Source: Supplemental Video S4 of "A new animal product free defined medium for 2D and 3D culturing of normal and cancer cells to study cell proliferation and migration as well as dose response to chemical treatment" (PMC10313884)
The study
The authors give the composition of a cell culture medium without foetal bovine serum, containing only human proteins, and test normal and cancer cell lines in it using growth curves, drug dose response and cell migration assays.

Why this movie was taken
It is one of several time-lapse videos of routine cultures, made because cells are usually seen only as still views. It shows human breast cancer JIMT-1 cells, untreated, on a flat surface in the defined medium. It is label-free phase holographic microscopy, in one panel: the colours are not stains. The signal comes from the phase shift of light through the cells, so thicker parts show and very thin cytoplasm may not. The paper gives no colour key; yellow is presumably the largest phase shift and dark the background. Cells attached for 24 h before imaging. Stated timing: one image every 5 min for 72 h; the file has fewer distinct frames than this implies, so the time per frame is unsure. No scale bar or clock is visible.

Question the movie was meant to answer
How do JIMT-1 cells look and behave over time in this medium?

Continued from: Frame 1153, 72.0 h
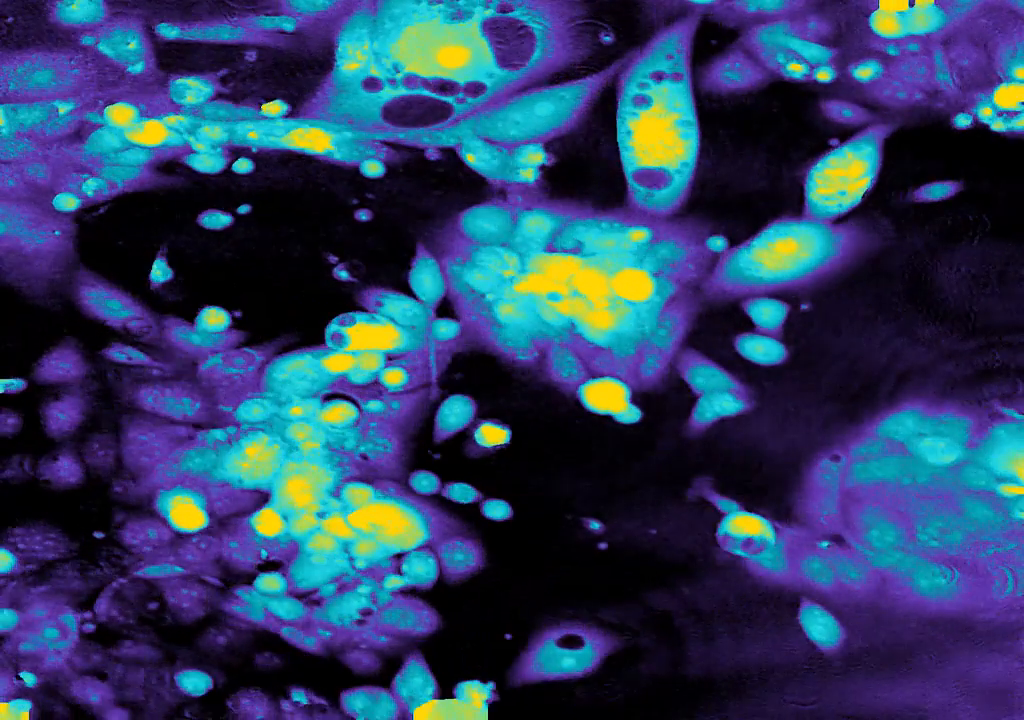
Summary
JIMT-1 cells live here by balancing surface adhesion, actomyosin contraction and cell contacts. At 0 h they are sparse, a mix of spread spindles and thick, round cells. By 9 h most single cells have moved and swapped neighbours, and by 28.5 h loose islands have formed. Cells stretch between anchors until one end gives way: a fan-like foot recoils near 19 h, a bridge detaches at 36 h and its tip advances, and a fan-shaped cell reverses near 45–46 h. Rounding is often reversible contraction, but small cells round and become two throughout, most credibly near 10.7, 23.9, 29.9–30.3 (three), 39.8, 42.2, 46.5, 48.6, 51.4, 53.9 and 59.5 h; the 53.9 h pair later separates. From about 50 h groups become denser, and by 72 h multilayered-looking islands, thin sheets and vacuolated giant cells cover two to three times the area covered at the start. Division and migration probably both contribute, but cells cross the field's edges, so I cannot apportion them. The forces and molecules are inferred, not imaged.

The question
The movie answers the question well for appearance and behaviour, but only partly for growth. JIMT-1 cells in this medium are very varied in size and shape, motile, loosely cohesive and able to divide, and they remain active at 72 h. The 0 and 72 h frames show the change from scattered cells to crowded islands; 28.5 and 41.4 h show spindles, islands and long processes; 23.8–24.0, 42.1–42.3 and 53.8–54.0 h show isolated cells dividing. The covered area rises from about 12% to 32% of the field and the number of separable bodies roughly doubles, but neither is a growth rate: thin borders and stacking prevent reliable counts, and cells enter and leave. Death is not measured; one dense round cell with a membrane balloon stays inactive from 13 h to the end and may be dead or arrested, while ragged thick bodies may be dying, blebbing in division or reconstruction errors. Without a serum culture alongside, the movie cannot say which behaviours the medium causes.

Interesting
Giant cells carry striking vacuoles. One is already full of them at 0 h and loses them from view as it rounds by 1.8 h; others swell by 72 h, so vacuolation comes and goes rather than only building up. Their low phase shift suggests watery compartments, perhaps macropinosomes feeding the cells or a stress response. I am confident of the vacuoles, not of their origin; fluorescent dextran uptake, lysosomal dyes and macropinocytosis inhibitors, with serum controls, would test this.

Giant cells round and respread without visibly dividing, as the large spindle does between 68.2 and 70.8 h, and one at 41.0 h splits into lobes that gather into one body again by 41.4 h. In ovarian cancer, imaged giant cells enlarge through multipolar mitoses that are not completed (PMC9957731), so this could be such an attempt; contraction pulses or blebbing could look similar. I am fairly sure of the reversible rounding, but not of ploidy or mitosis; a histone reporter, DNA content and myosin inhibition would separate these.

Bridges between groups thin, release and sometimes become migrating files, so cells may be sorted by whichever anchor is stronger. The releases are clear, but the mechanical cause is a guess. Traction-force imaging, with blocking of E-cadherin or integrins, would test it; a membrane label would distinguish files from single stretched cells.

